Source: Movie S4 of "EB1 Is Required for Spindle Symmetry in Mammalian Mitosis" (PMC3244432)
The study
The authors microinject monoclonal antibodies against EB1 or APC (adenomatous polyposis coli protein, a tumour suppressor) into living NRK-52E cells, a normal rat kidney epithelial line that stays flat during mitosis, and film them to test what the two proteins do in mitosis. A non-specific mouse IgG (4 U) is the control.

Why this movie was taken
It is the example for C-APC 9.9, an antibody that binds the basic, microtubule-binding region near the C-terminus of APC. The cell was injected in prophase, before nuclear envelope breakdown, in a confluent culture, so uninjected neighbours are also in view. Single panel, phase contrast, greyscale; no fluorescent marker is shown (a red dextran mixed with the antibody was used separately to confirm injection). Frames were taken every 30 s, for up to 2 h; the file has 161 frames. No clock or scale bar is printed.

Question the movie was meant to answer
How do the chromosomes and the outline of the injected cell behave through mitosis, and does anything differ from a control-injected cell?

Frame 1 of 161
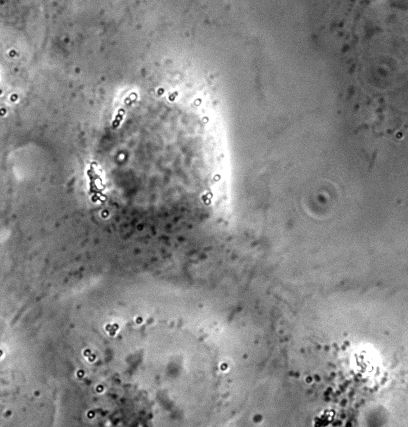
The injected kidney epithelial cell is in late prophase, with its chromatin condensed but its nucleus probably not yet open. Dense, mottled threads fill the large nucleus, whereas the interphase neighbour below it keeps a smooth nucleus with a few discrete dark bodies, probably nucleoli. One darker patch at the edge of the prophase nucleus may be a remnant nucleolus or clumped chromatin. Refractile droplets line the nuclear border and small organelles crowd along one side without entering, which suggests that the envelope still excludes them, although its rim is not sharply resolved.

Normally, envelope breakdown lets spindle microtubules reach the kinetochores. The chromosomes then congress to a metaphase plate, the checkpoint releases anaphase once they are attached, and an actomyosin furrow divides the cell between the separating sets. Phase contrast shows chromosomes, organelles and cell outline, but the spindle must be inferred.

APC binds microtubules through its basic C-terminal region and EB1 through a nearby site; other work links it to kinetochore attachment and spindle positioning. The antibody, already inside, should mask the basic region, so alignment, anaphase timing, spindle position and furrowing are what to watch. A single frame cannot yet reveal any defect.

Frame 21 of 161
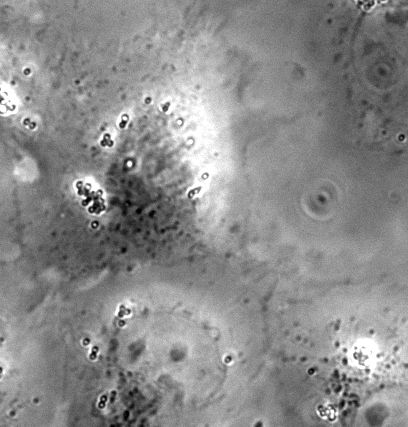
The injected cell has most likely crossed from prophase into prometaphase during these ten minutes. The dark patch at the nuclear edge faded within the first few minutes, as expected of a dissolving nucleolar remnant. Over roughly the middle of the interval the boundary between nucleus and organelles blurred, and dark granules now lie among the lowest chromosome threads. This suggests that the envelope no longer excludes cytoplasm, though no single moment of breakdown is resolved.

The ring of droplets has drawn inward and the chromosomes occupy a smaller, coarser-textured area, probably because spindle microtubules have begun to capture and gather them. Some of this could instead be the loss of a taut nucleus, which might also explain why the sharp bright flank has become diffuse.

No metaphase plate is visible. Masking APC's basic region has not visibly prevented mitotic entry, but alignment cannot yet be judged. The interphase neighbour keeps its nuclear rim and nucleoli.

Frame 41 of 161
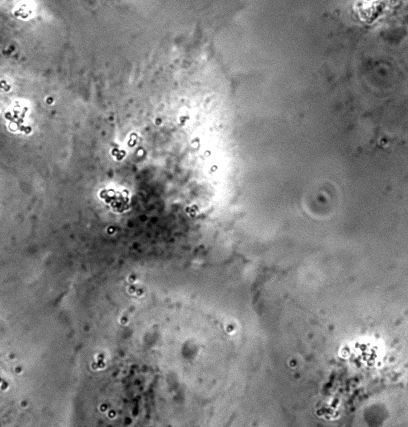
The injected cell still appears to be in prometaphase, with its chromosomes being rearranged but not aligned. The fairly even field of threads has broken into coarser clumps separated by pale gaps, most clearly in the upper part of the former nuclear area late in the interval. Spindle microtubules are probably moving chromosomes and displacing organelles there, although the spindle itself is invisible. Dark granules crowd the lower part and obscure the chromosomes, so the densest patch should not be taken for a plate.

The droplets continue to close in gradually from the left and top, beyond the sideways drift shared with the neighbouring nucleus. This fits loss of the nuclear boundary and modest contraction of the cell body. The upper margin has become more ragged, perhaps as the periphery begins to retract, but the cell remains spread and shows no furrow.

Twenty minutes of filming without a clear plate does not by itself demonstrate an APC-dependent delay; a control-injected cell would be needed for comparison.

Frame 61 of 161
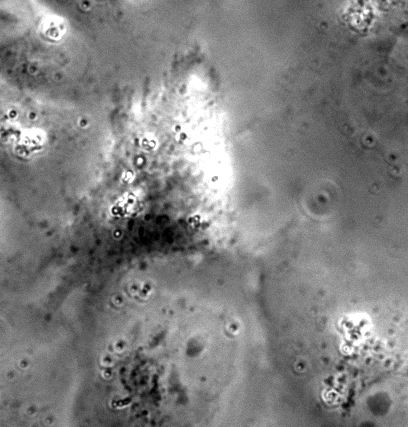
The injected cell is now clearly contracting while its chromosomes remain unaligned. Its left and upper margins draw inward gradually, becoming distinct about halfway through the interval and ending as a ragged, streaked fringe. These streaks, and the wavy strands at the lower left, are probably retraction fibres or folds left as adhesions release and cortical actomyosin tightens. The brighter flank and converging droplets suggest that the cell body is thickening. Droplets in the left-hand neighbour move toward it, whereas the nucleus below barely shifts, so that neighbour is probably being pulled through shared junctions or spreading into vacated space.

The granule-rich dark zone has packed into a broad band along the cell's lower side, but this looks like crowded organelles rather than a metaphase plate. Mottled material still fills the area above, without separating chromosome sets or a furrow. Contraction at this stage is probably ordinary mitotic retraction: the cell injected with the control antibody 4 U also starts to pull in one edge about 27 min into its film, well before its anaphase. In HeLa cells, Ect2 activates RhoA from prophase to drive such rounding (PMC3763371).

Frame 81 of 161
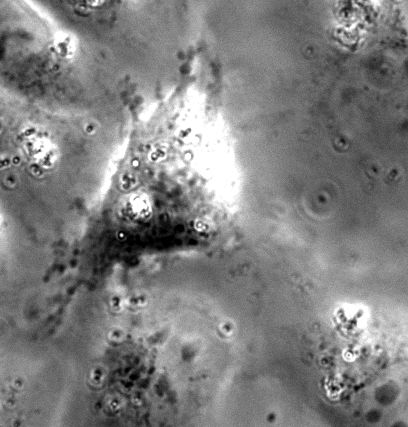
The injected cell keeps pulling in, most quickly during the first half of the interval, and now takes the shape of a sheet under tension between a few anchors. Its left margin sharpens first into a bright, nearly straight edge, and the lower margin then tightens into a shallow arc. Cortical actomyosin is probably shortening between corners that still adhere at the top and lower left. The streaks outside the margin have condensed into beaded tufts there, supporting the earlier reading of retraction fibres. A small ruffle flickers at the lower edge early on; from about the middle of the interval a flap throws out thin curled strands there and then shrinks to a dark nub, probably membrane folding as the edge pulls free.

Droplets in the left neighbour continue toward the retreating edge, so that cell is probably being pulled or spreading inward.

Inside, dark clumps lie above the organelle band, but no plate, separating sets or furrow can be made out. The cell is therefore contracting without visible anaphase and without rounding evenly. The 4 U control cell likewise retracts unevenly between anchored fibres for almost 20 min before its chromosomes part, so this shape is probably ordinary mitotic retraction in a confluent sheet rather than contraction uncoupled from the chromosome cycle.

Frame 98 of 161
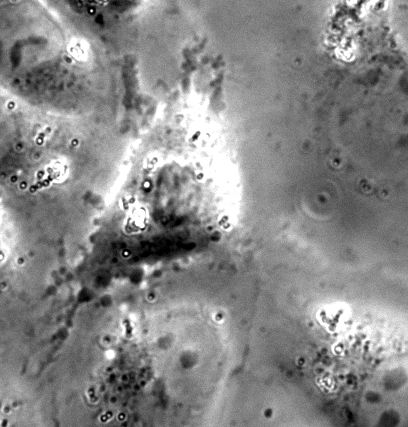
The injected cell has entered anaphase from a loose metaphase. Early in the interval the scattered clumps gather above the organelle band into one thick, ragged, oblique mass with stray pieces beyond it, probably a poorly congressed plate. At about 45 min this mass splits. A dense set moves toward the organelle band, parted from it by a narrow pale gap that confirms the band is not a plate; the other set draws away as elongated dark streaks under a domed edge. Streaks still span the zone between, probably trailing or lagging chromosome arms. The checkpoint has been satisfied or overridden, and phase contrast cannot say which. In the 4 U control cell a narrow line of chromosomes splits into two arcs at 46–47 min of its own film, so congression looks looser here but a delay is not evident.

Contraction has largely slowed, with the straight left edge and anchoring corners mostly holding. From about 43 min, shortly before the split, round dark bodies swell and vanish within a frame or two at the lower-left corner, then spread along the scalloped lower margin. These are probably blebs, formed where cortical pressure lifts the membrane off its cortex. The control cell shows none, so an antibody effect is plausible, though damage to this one cell remains possible.

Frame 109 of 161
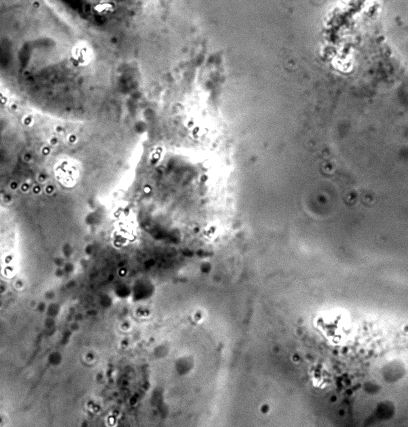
The injected cell is advancing through anaphase, with its two chromatin sets now well apart. The lengthwise streaks inside the dome fade as dark material gathers into two opposed masses, unmistakable by about the middle of the interval. The lower mass becomes a tilted, compact bar, the upper one stays more diffuse, and the distance between them grows by more than half. A paler zone opens between them but is still crossed by faint strands, perhaps lagging arms. At a similar time after its split, the 4 U control cell has two smooth arcs around a clear zone, so segregation looks less tidy here.

The cortex becomes more active: dark round bodies multiply around the lower left, and two large ones swell at the lower edge twice, about a minute and a half apart, fitting blebs pushed out by actomyosin pressure. The organelle band loosens and pales, and the bright flank dims, probably as the cell body thins or cytoplasm is redistributed. I see no furrow between the masses. Blebs are known from some normal anaphases, but the control cell in this line separates its chromosomes without them, which makes these a candidate antibody effect; one cell cannot prove it.

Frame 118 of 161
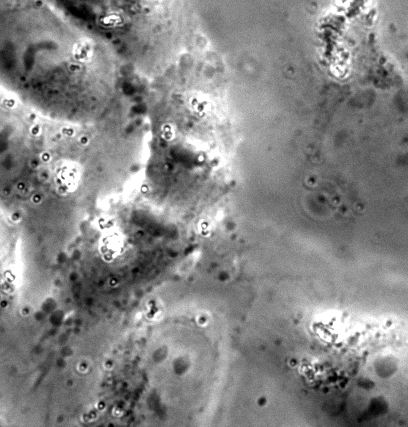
The injected cell is completing chromosome segregation and probably beginning cytokinesis. The upper chromatin mass, diffuse before, compacts progressively into a dark bar, clearest in the second half of the interval, while the lower bar persists. The gap between them widens only slightly and then holds, so most anaphase movement is over, and the strands crossing it become less distinct, which makes persistent lagging arms less likely. Masking APC's basic region has therefore not blocked separation, although small segregation errors would be missed here.

From about the middle of the interval, the taut left edge bends inward between the two sets, probably an early, one-sided furrow where midzone signals activate RhoA and actomyosin. Tension around the remaining anchors could also bend it, and no matching ingression is clear opposite. The 4 U control cell also furrows first from its already taut edge, so one-sidedness by itself is not a defect.

The two large bodies at the lower edge are gone within 30 s, while others swell and shrink around the lower half and rounded bodies appear at the upper margin. This rapid turnover supports dynamic blebs, with cortical contractility extending well beyond the presumptive furrow.

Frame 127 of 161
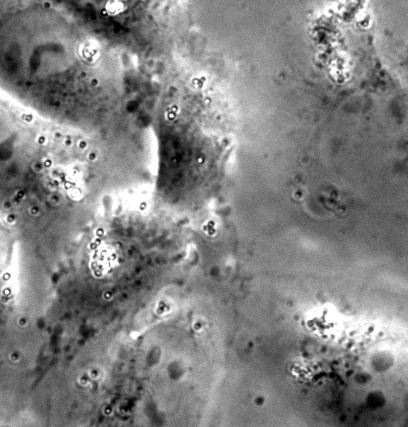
The injected cell is probably moving from late anaphase into telophase as cytokinesis advances. Its left edge moves steadily inward, and the corner between the two chromosome sets deepens into a notch. This strengthens the reading of an actomyosin furrow, although anchor tension may still contribute. Only a narrow pale strip now parts the two halves; ingression from the opposite side is at most suggestive, and no separation is visible.

Both chromatin bars lose definition early in the interval. The upper one merges into a broad, dark, speckled area beside the smooth left edge, and the lower one breaks into granular texture. Chromosomes may be starting to decondense as envelopes re-form, but this is fast. Organelles covering them, or the upper half thickening as it contracts, could hide them equally well; no nuclear rim is visible.

Blebs still come and go, with large ones swelling briefly late on, but are sparser at the end, perhaps because cortical contractility is starting to calm. Masking APC's basic region has not prevented the onset of furrowing.

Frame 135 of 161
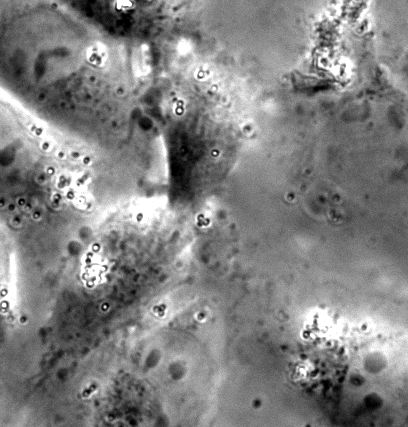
The two halves of the injected cell are pulling apart, which makes cytokinesis more likely than simple contraction around anchors. Droplets in the upper half shift up and away from the division zone while those in the lower half shift the opposite way, yet the nucleus of the neighbour below barely moves, so field drift cannot explain it. Elongation of the late spindle, polar traction and furrow contraction could all contribute. The upper half's left edge retreats further and the cytoplasm behind it darkens, probably as the cell thickens there. A droplet cluster on the far side of the division zone moves inward, hinting at ingression there, but no complete cleft is resolved and a bridge may remain.

Blebs keep turning over at the upper left, but around the lower half they become fewer, with only scattered ones still swelling; a small one at the base of the taut edge gives way to a short, bar-like protrusion. Cortical contractility therefore seems to be calming gradually rather than switching off. No nuclear rim is visible, so envelope re-formation remains unconfirmed.

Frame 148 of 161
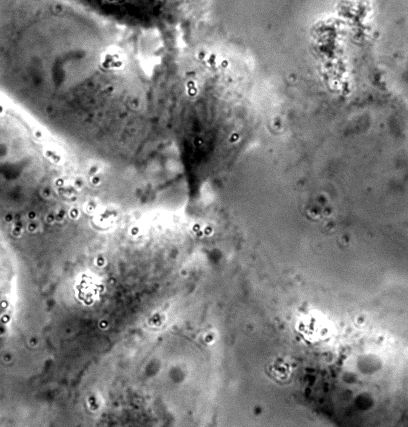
Cytokinesis is now probably nearing its final stage, with the injected cell's cytoplasm drawn down to a narrow neck. The dark end of the upper half tapers from a broad block to a thin wedge pointing at the division zone. A bright notch opens on the side opposite the taut edge early on and persists, which supports ingression from both sides, although thickening makes its own halo. Droplets in the two halves keep moving apart. The furrow is probably narrowing around the spindle midzone; abscission is not visible.

The short protrusion at the base of the taut edge elongates and is joined by another branching strand by mid-interval. Both then thin, and the edge is less sharply bounded by the end. Actin-driven protrusion or membrane pulled out along remaining adhesions could produce this. Blebs dwindle in the second half, perhaps as the cortex relaxes and daughters begin to respread. The upper-left neighbour shifts toward the upper half. No clear nuclear rim is visible.

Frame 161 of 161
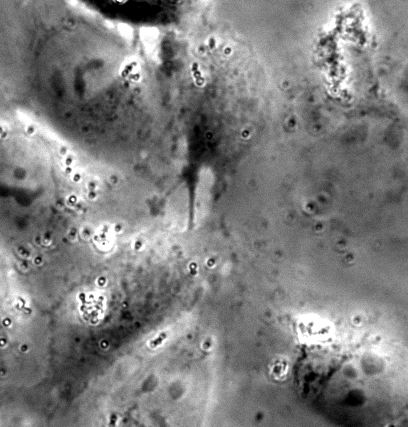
Cytokinesis has reached the stage of a thin connection: the wedge of cytoplasm at the base of the upper daughter is drawn out into a dark, narrow strand, probably the intercellular bridge, with a clear slot opening along its other side. This strengthens the case for ingression from both sides. The strand still reaches the lower daughter's margin, so abscission is not seen; a retraction fibre could look similar, and no midbody is resolved.

Droplets beside the division zone recede from the upper daughter by more than the neighbouring nucleus moves, so the daughters are separating, probably by crawling. The lower daughter's bright margin dims steadily, suggesting that it is flattening and respreading. The side strand keeps its tufted tip, favouring membrane tethered to an adhesion over active protrusion.

No clear daughter nuclei are visible. Masking APC's basic region therefore did not prevent segregation or deep furrowing. Contraction before anaphase also occurs in the 4 U control cell, so what sets this cell apart is its loose chromosome congression, untidy early separation and widespread blebbing; more cells are needed to tie these to the antibody.

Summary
An epithelial cell divides by breaking down its nuclear envelope, attaching chromosomes to spindle microtubules, separating them once the checkpoint is satisfied, and cleaving between the sets with an actomyosin furrow. APC's basic region, which binds microtubules, is the antibody's target. The injected cell began in late prophase (0 min) and probably lost its envelope within 10 min. Its chromosomes stayed in unaligned clumps while, from about 20–30 min, the cell body retracted, leaving ragged fibres and, by 40 min, a straight, taut edge between anchors. From about 41 min the clumps gathered into one thick, ragged mass, probably a loose plate. Blebs began at about 43 min, and the mass split at about 45 min. Strands trailed between the sets, which became two compact bars by 58.5 min. The taut edge bent inward between them from about 55–57 min and had deepened into a notch by 63 min. Blebbing peaked around 55–57 min and then declined. The halves moved apart from about 63 min, and by 80 min the daughters were respreading, joined by a thin strand that is probably an intercellular bridge. Abscission and clear daughter nuclei were not seen.

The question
The chromosomes congressed only loosely (frames 83–90) yet separated into two sets (frames 91–118), so masking APC's basic region did not block anaphase or deep furrowing (frames 127–161). Compared with the cell injected with control antibody 4 U, three things differ. Its chromosomes formed a narrow line before separating, whereas here they formed a ragged mass. Its separating sets left a clear zone, whereas strands crossed the gap here. Its outline showed no blebs, whereas here they spread well beyond the furrow. Two things do not differ: the control also retracted unevenly almost 20 min before anaphase, and its chromosomes parted at 46–47 min of its film. Organelles hide part of both plates, the films may start at slightly different stages, and one cell each cannot establish an APC-specific effect or exclude a small delay.

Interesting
1. Blebbing began a minute or two before the chromosomes split, and another antibody to APC's C-terminal part (C-APC 28.9, Movie S5) also gave blebs before anaphase. Microtubules may normally restrain RhoA or cortical detachment through APC, or this cortex may simply have been damaged. I am fairly confident of the order but unsure of the cause. Filming myosin II, a RhoA sensor and labelled chromosomes in antibody- and 4 U-injected cells would test it.

2. The left neighbour's droplets followed the retreating edge (30–40 min), suggesting that it was pulled through junctions or spread into vacated space. The movement is fairly clear, the mechanism is not. Labelled E-cadherin, laser cuts at the junction and a neighbour lamellipodium marker would separate these.

3. The first convincing inward bend arose along the edge already under tension, while ingression opposite became apparent about 10–15 min later. The control cell also furrowed first from its taut edge, so early tension and adhesion may generally bias where furrowing starts in this flat line. I am only moderately sure. Imaging anillin and midzone microtubules on patterned adhesions would show whether anchor position sets furrow symmetry.

